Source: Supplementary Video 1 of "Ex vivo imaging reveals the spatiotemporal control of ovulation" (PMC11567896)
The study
The authors isolate antral follicles (an oocyte surrounded by somatic cells) from the ovaries of 23–28-day-old mice, culture them on a membrane, trigger ovulation in the dish with the hormone hCG (an analogue of luteinizing hormone, given with FSH and EGF), and film them to study how ovulation proceeds.

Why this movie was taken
It is part of the basic description of ovulation in culture; no inhibitor is mentioned. The follicle comes from a transgenic mouse (CAG-TAG) expressing a cell membrane marker (Myr-TdTomato, green) and a chromosome marker (H2B-GFP, magenta). Confocal microscopy. Left: the whole follicle; right: enlargement of the dashed square. Frames are 10 min apart; the printed clock (h:min, most likely time after hCG addition) runs from 01:10 to 14:00. Scale bar 100 µm (left panel).

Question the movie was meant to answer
After the hormone is added, how do the size and shape of the follicle, its cells and the oocyte change, if at all, and when?

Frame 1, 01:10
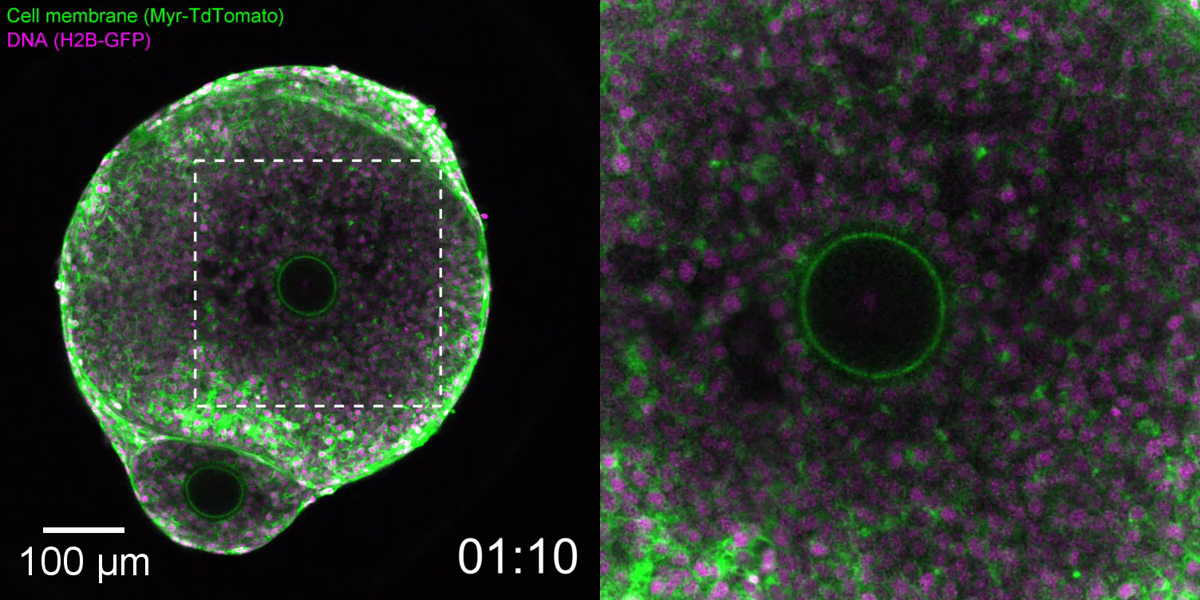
An antral follicle is a hormone-responsive sac built to mature one oocyte and release it. The theca forms its outer wall, seen here as flattened nuclei and dense Myr-TdTomato membranes at the rim. Inside lie the mural granulosa cells, and cumulus cells surround the oocyte, which is about 75 µm across in a follicle roughly 500 µm wide.

From other work, LH or hCG acts mainly on theca and mural granulosa cells, because the oocyte and cumulus have few or no LH receptors. Mural cells relay the signal through EGF-like factors, and falling cGMP releases the oocyte from meiotic arrest. Cumulus cells then secrete a hyaluronan matrix and spread apart, while the wall is remodelled until it ruptures at one site. The movie asks when the follicle, its cells and the oocyte change shape during this sequence.

At 01:10 the follicle looks pre-ovulatory and intact: its wall is continuous and granulosa nuclei crowd close to the round, central oocyte. Dark gaps among them may be small fluid spaces, though signal also fades with depth. Faint H2B-GFP at the oocyte's centre cannot settle whether its nucleus is still intact. A smaller attached follicle, with its own oocyte and no visible antrum, probably lacks much LH response and offers a useful comparison.

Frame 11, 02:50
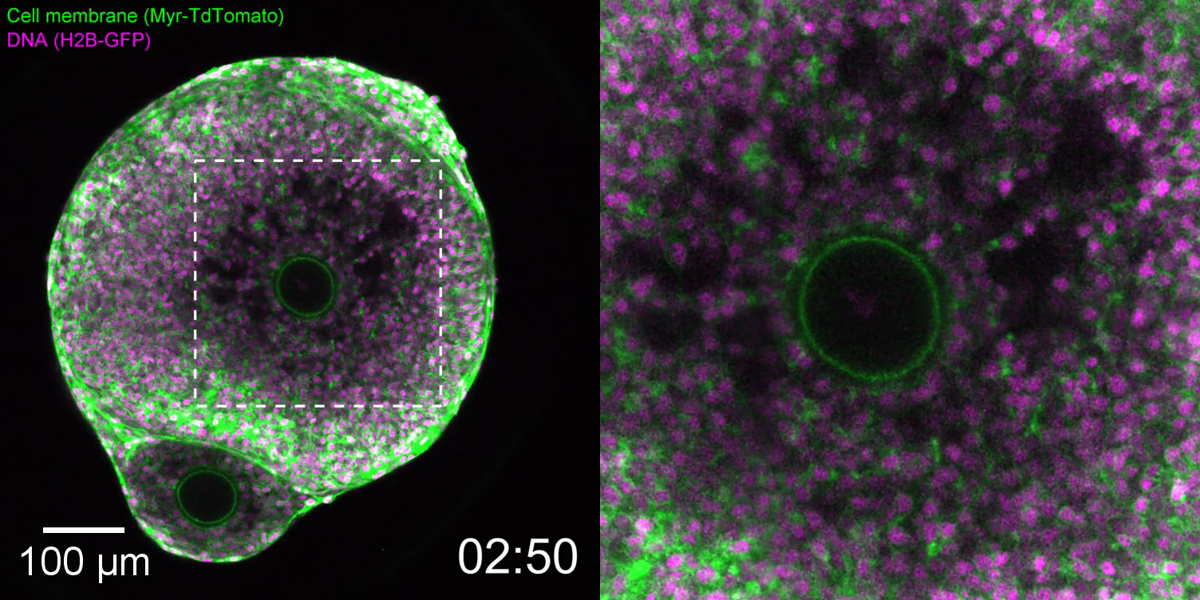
The main follicle has begun to swell and take in fluid, while the oocyte holds its place. The follicle widens by about 4% (roughly 525 to 545 µm), and from about 01:40 the small gaps among the granulosa cells deepen and merge into irregular cavities around the oocyte, most clearly between it and the nearest mural wall. Their growth over successive frames, with the oocyte's cross-section nearly constant, supports the earlier guess of fluid spaces over simple depth fading.

Water probably follows osmotically active material released between the cells. Hyaluronan is a candidate, since its synthase is induced within hours of hCG in other work, but neither matrix nor flow is labelled here. Cells close to the oocyte have not clearly dispersed, so cumulus expansion is not yet evident. The attached follicle's section also enlarges by a few per cent, its oocyte included, so a small shift in imaging depth may add to the measured swelling, and the comparison does not show a stage-dependent response. Granulosa H2B-GFP looks brighter, possibly just from better light penetration, and the oocyte's faint central signal still cannot report meiotic resumption.

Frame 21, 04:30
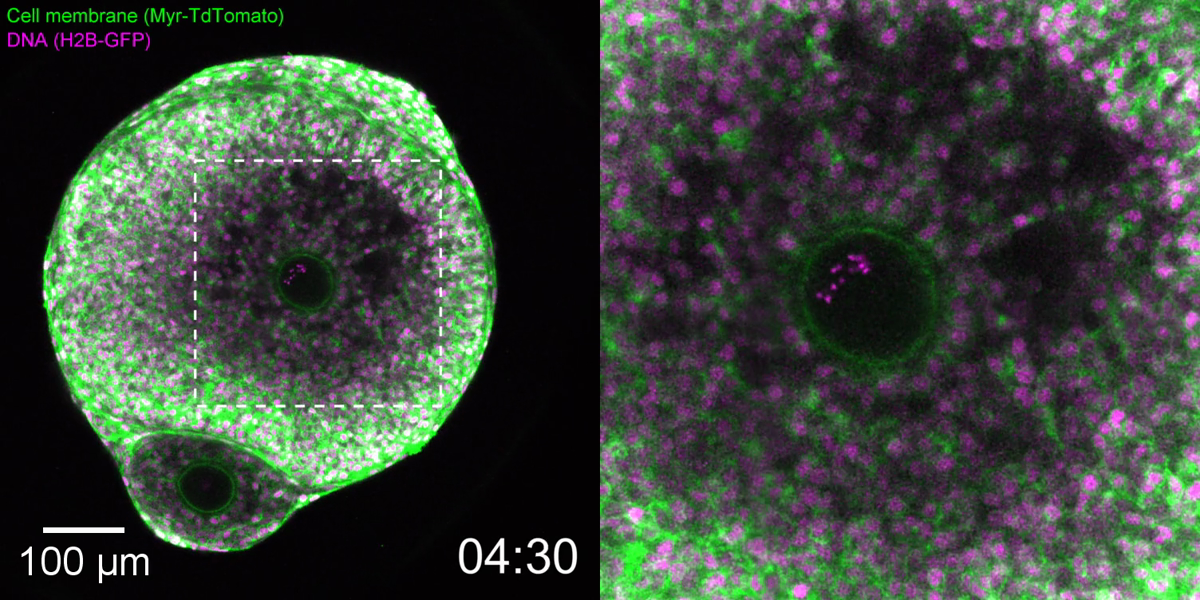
The main follicle's oocyte has resumed meiosis. At 03:00 its chromatin appears as a bright H2B-GFP ring about 12 µm across, with a few clumps beside it, almost certainly chromatin wrapped around the nucleolus of a nucleus preparing to break down. By 03:10 the ring is crumpling into clumps, by 03:20 only a compact group of bright bodies remains, and between 03:50 and 04:30 these open into an arc of separate dots, off-centre towards the cortex. The nucleus may also have come into focus, but loss of the ring and rearranging dots indicate nucleolar disassembly and condensed chromosomes, almost certainly paired homologues.

The nuclear envelope probably broke down between about 03:00 and 03:20, as cGMP and then cAMP fell and CDK1 activated; neither envelope nor spindle is labelled. In isolated mouse oocytes, chromosomes spread into a ring on the forming spindle before aligning; the arc fits this prometaphase stage. No segregation or polar body is visible. The attached follicle's oocyte shows no comparable condensation, consistent with continued arrest.

The follicle's further 1–2% widening comes in one step at 03:40, when the attached follicle and its oocyte also enlarge, so it is probably a change of imaging depth. Nuclei around the oocyte are some 15% less densely packed than at the start, a modest loosening rather than obvious cumulus dispersal.

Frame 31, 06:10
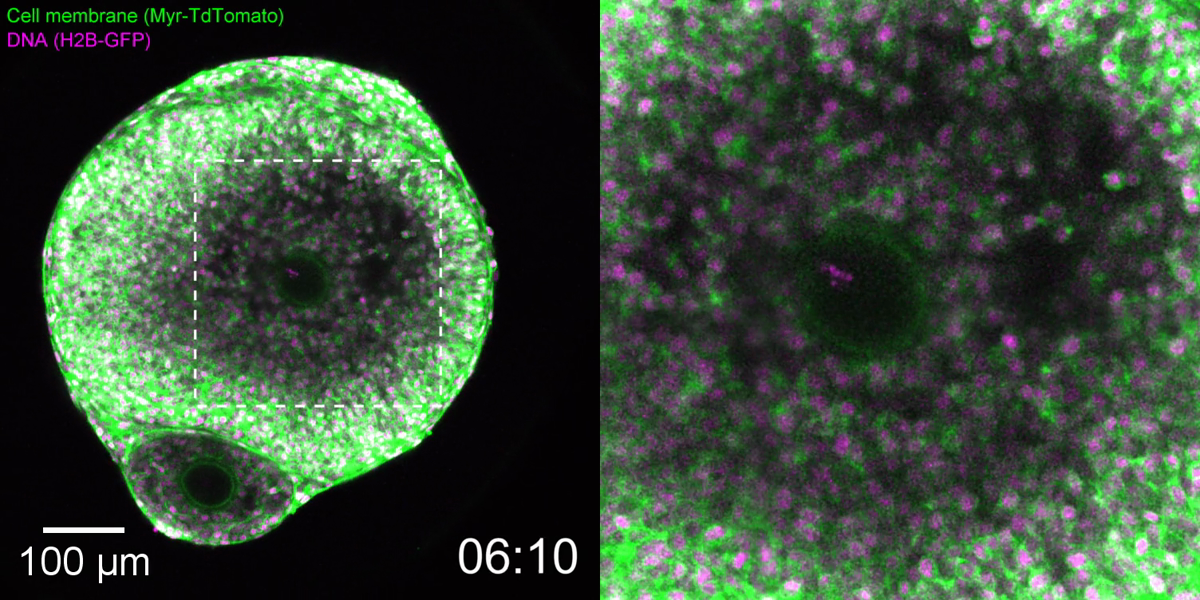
The main follicle's oocyte appears to be moving through prometaphase I towards metaphase I. Its chromosomes remain separate dots until about 05:20, then gather into a short, tight cluster by 06:10, roughly halving their spread from about 30 to 15 µm. A forming spindle probably draws the paired homologues towards its equator by balancing kinetochore–microtubule forces. Alignment is not proven, however: the oocyte's outline has become narrower and blurred, so it may have shifted in depth, leaving some chromosomes out of plane. No segregation is visible, and the attached follicle's oocyte still shows no condensed chromosomes.

The follicle's early swelling has paused, with its width staying near 550 µm. The cavities beside the oocyte look hazier and less sharply bounded, perhaps because cells or matrix are spreading into them, though loss of signal at depth could look the same. Cumulus nuclei still surround the oocyte, so clear expansion cannot yet be claimed. The wall remains intact.

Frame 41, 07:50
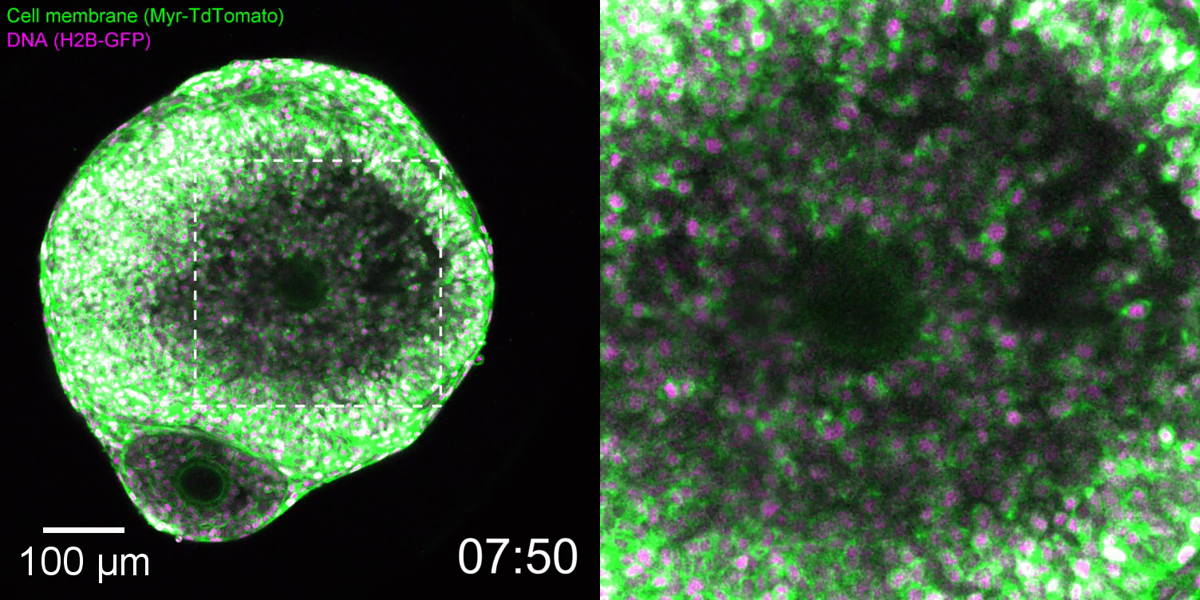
The follicle is still reorganising internally while its outer size holds, with its width staying near 550-555 µm. The mural granulosa layer is separating more clearly from the looser cells inside. Its inner edge sharpens, and by 07:50 a narrow cleft opens beneath the mural cells on the side facing the earlier cavities. Many mural cells there remain elongated toward the centre. Fluid or unlabelled matrix is probably collecting at this boundary as cell contacts loosen. Individual interior cells also stand out better, but their spread around the oocyte is too slight to call cumulus expansion.

The oocyte's chromosomes fade by about 07:00 and are gone by 07:20, as its outline blurs. The oocyte or spindle has most likely moved out of the focal plane, since no two separating chromosome sets or polar body appear. The attached follicle's oocyte also shrinks slightly in section, so whole-tissue movement may contribute. Meiotic progress beyond the clustered stage therefore cannot be judged. The wall remains continuous, with no rupture.

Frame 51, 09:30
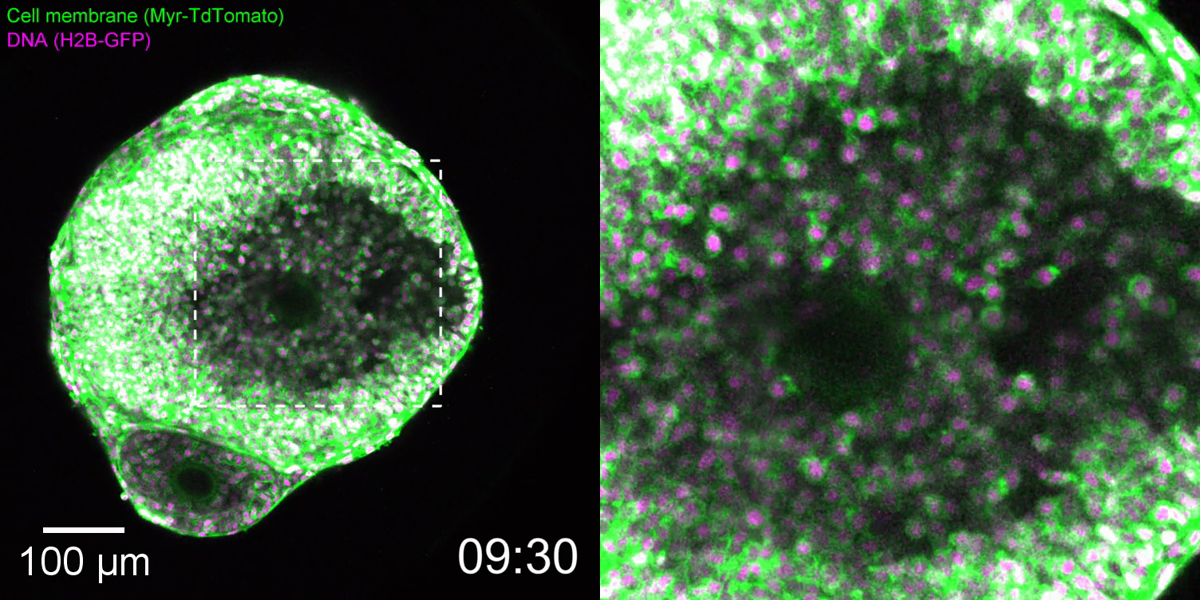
The follicle has apparently switched from expanding to contracting. Its width holds at about 555 µm until roughly 08:20, then falls steadily to about 530 µm by 09:30, and it shortens along the other axis too, so the section is about 10% smaller overall. Smooth-muscle-like cells in the theca externa are the likely force generators, known from other work to contract before ovulation and to be sparser at the apex [PMC5429765], but neither muscle nor tension is labelled here. In another follicle of this study, whose fluid carried dextran, the section shrank by about a fifth before any dextran was seen outside, so leakage is not needed to explain shrinkage. A change in imaging depth does contribute, because the attached follicle's section shrinks as well, its oocyte from about 52 to 46 µm across.

The mural granulosa layer thins markedly on the side facing the cavities, where the wall falls from about 55 to 30 µm, bulges into a blunt tip and lets the loose interior reach almost to it. This may be the future rupture site, but the wall is still continuous.

Interior cells now stand apart as rounded, separate cells in unlabelled space, making cumulus expansion more convincing, probably driven by hyaluronan-rich matrix. The oocyte remains blurred without visible chromosomes, so its meiotic stage is unresolved.

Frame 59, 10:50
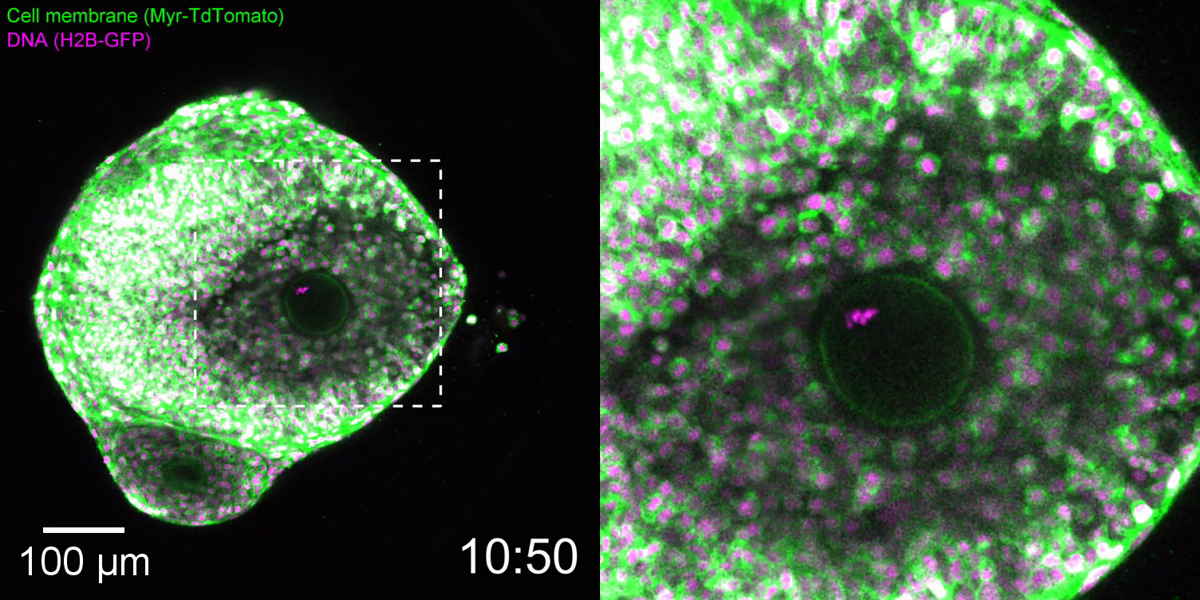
The follicle appears to have begun rupturing, at the blunt tip suspected earlier. A few specks appear just outside it at 10:40, and by 10:50 a small cluster of cells with membranes and nuclei lies there. No gap is visible in this plane, so the opening is probably small or lies above or below it; cells shed from the surface are a less likely explanation. Fluid may have leaked first, as in a dextran-filled follicle of this study, but it is unlabelled here.

The follicle draws into a cone, narrowing across while keeping its length, which fits continued contraction pressing on a weakened wall, now under 20 µm thick behind the tip. Proteases probably thin that wall, though none are labelled. Loose interior cells fill the cavity behind the tip by 10:40, and the oocyte moves about 45 µm nearer to it, fastest in the last 30 minutes.

The oocyte is sharp again, and its chromosomes form one compact bar, about 16 µm long, near the cortex. Its earlier fading was therefore mainly a depth shift. The chromosomes were out of view from about 07:20 to 10:10, so a division then cannot be excluded. Metaphase I is still likelier: this is about 8 h after envelope breakdown, when cultured mouse oocytes have aligned first-meiosis chromosomes and most extrude the polar body later [PMC4418673].

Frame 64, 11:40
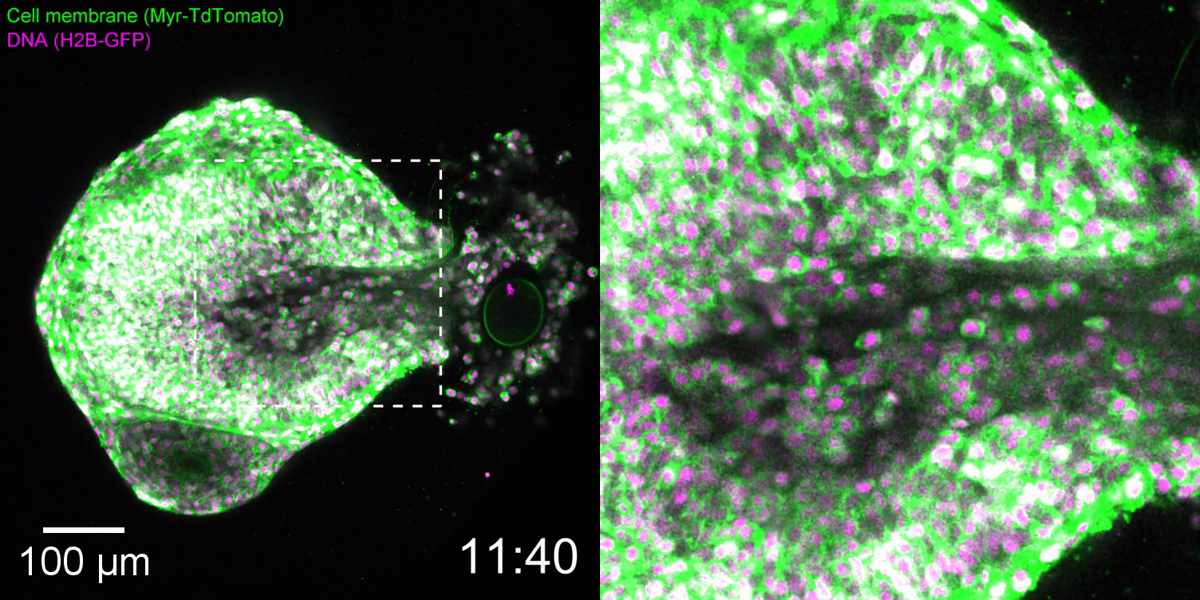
The follicle ovulates: between 11:10 and 11:20 the oocyte passes through the wall, confirming the blunt tip as the rupture site. Loose cells escape first, their cluster outside growing from 10:50 to 11:10. The oocyte then moves about 20 µm, 35 µm and finally 170 µm in successive 10-minute intervals. This acceleration suits a pressurised interior emptying once the gap is wide enough. Contraction is the probable driver, though force is not measured here.

Outside, the oocyte is still surrounded by dispersed cells, probably cumulus held in unlabelled matrix, and its section changes from nearly round to oval (about 80 by 70 µm), perhaps from squeezing. Behind it, the cavity narrows to a funnel as mural cells close in, while remaining loose cells stream toward the opening in drawn-out files. Most mural granulosa stays put; in vivo such cells form the corpus luteum.

The chromosomes alternate between a bar and a rosette of dots, consistent with one metaphase plate, probably of meiosis I, turning as the oocyte rolls. No segregation is visible as the oocyte leaves, so release probably precedes anaphase I, unless that division went unseen while the chromosomes were out of focus.

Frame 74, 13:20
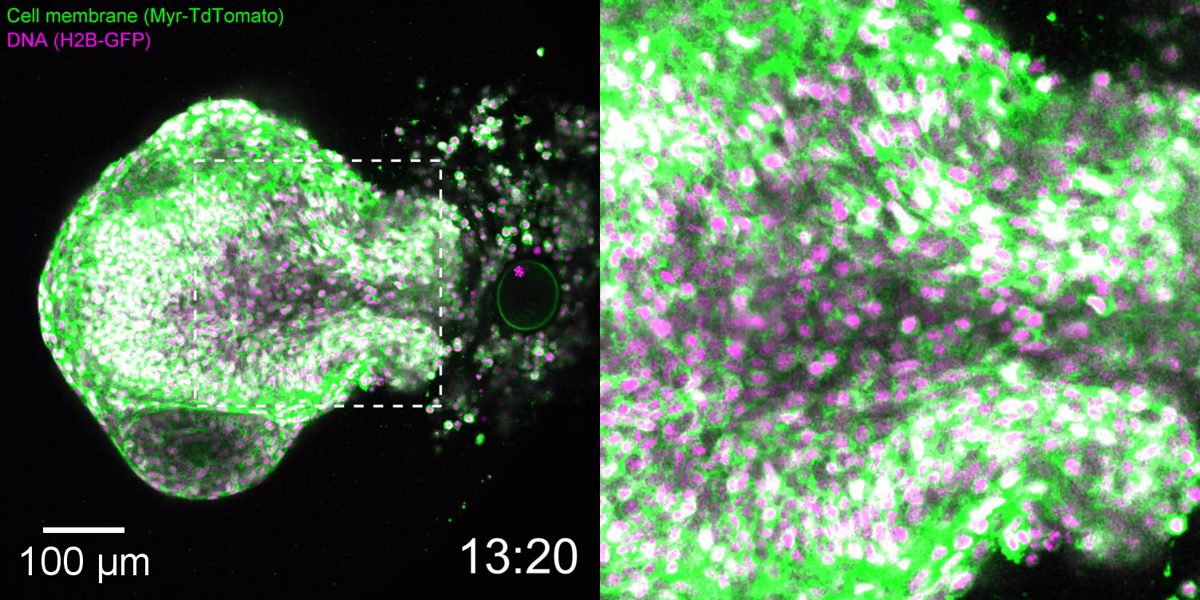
The ruptured follicle is now closing in on its emptied cavity, and mural granulosa is being pushed out through the breach. From about 12:10 the granulosa on both sides of the opening bulges beyond the membrane-bright outer wall as thick, rounded lips, with a notch behind them. The channel between them narrows from roughly 110 to 45 µm, mostly by 12:30. Residual contraction or recoil of the wall probably squeezes the soft inner layer outward, though mural cells could also be moving actively. The main body barely shrinks, so the cavity appears to fill mainly by cells rearranging inward. Files of drawn-out cells at 12:00 give way to a more crowded interior, suggesting that outflow has slowed.

Outside, the oocyte drifts only about 25 µm, so the fast expulsion is over, yet it stays oval. Cumulus cells spread farther apart, probably as their matrix swells or loosens. The chromosomes still form one cluster, a bar and then a rosette by 13:20, without visible segregation, so anaphase I has not evidently begun. From 12:10 a bright H2B-GFP body about 8 µm across, with little membrane signal, sits some 16 µm beyond the oocyte's membrane, on the chromosomes' side. It is probably the condensed nucleus of a dying cumulus cell, because it lies farther out than a polar body normally would, but a polar body cannot be excluded.

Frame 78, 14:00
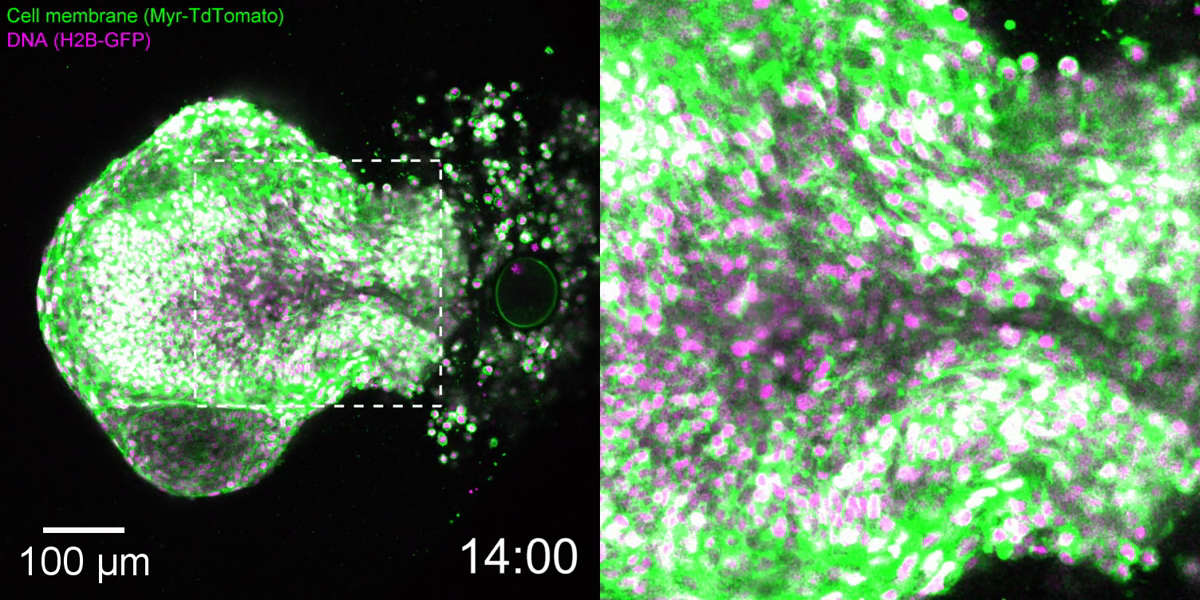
The ruptured follicle keeps closing its exit, and almost nothing more leaves. The passage between the granulosa lips narrows from about 45 µm to a cell-poor slit of 10–20 µm, mostly by 13:40. One lip does most of the work, arching 25–30 µm into the channel, while the elongated theca nuclei behind it shift inward by roughly 10 µm. That shared movement suggests the wall is pinching the neck, although granulosa rearrangement could contribute. The main body's outline is steady, so any remaining contraction is probably local. Loose cells still crowd the inner cavity, and the lips have not sealed or visibly begun luteinising.

Outside, the oocyte barely moves among its scattered cumulus cells and keeps its oval section. Its chromosomes still form one cortical cluster, blurred at 14:00. The bright body outside it keeps its distance of about 15 µm, and no polar body is recognisable against the oocyte's surface, so completion of meiosis I is not demonstrated. The attached follicle stays intact throughout, consistent with rupture requiring a mature, hormone-responsive follicle.

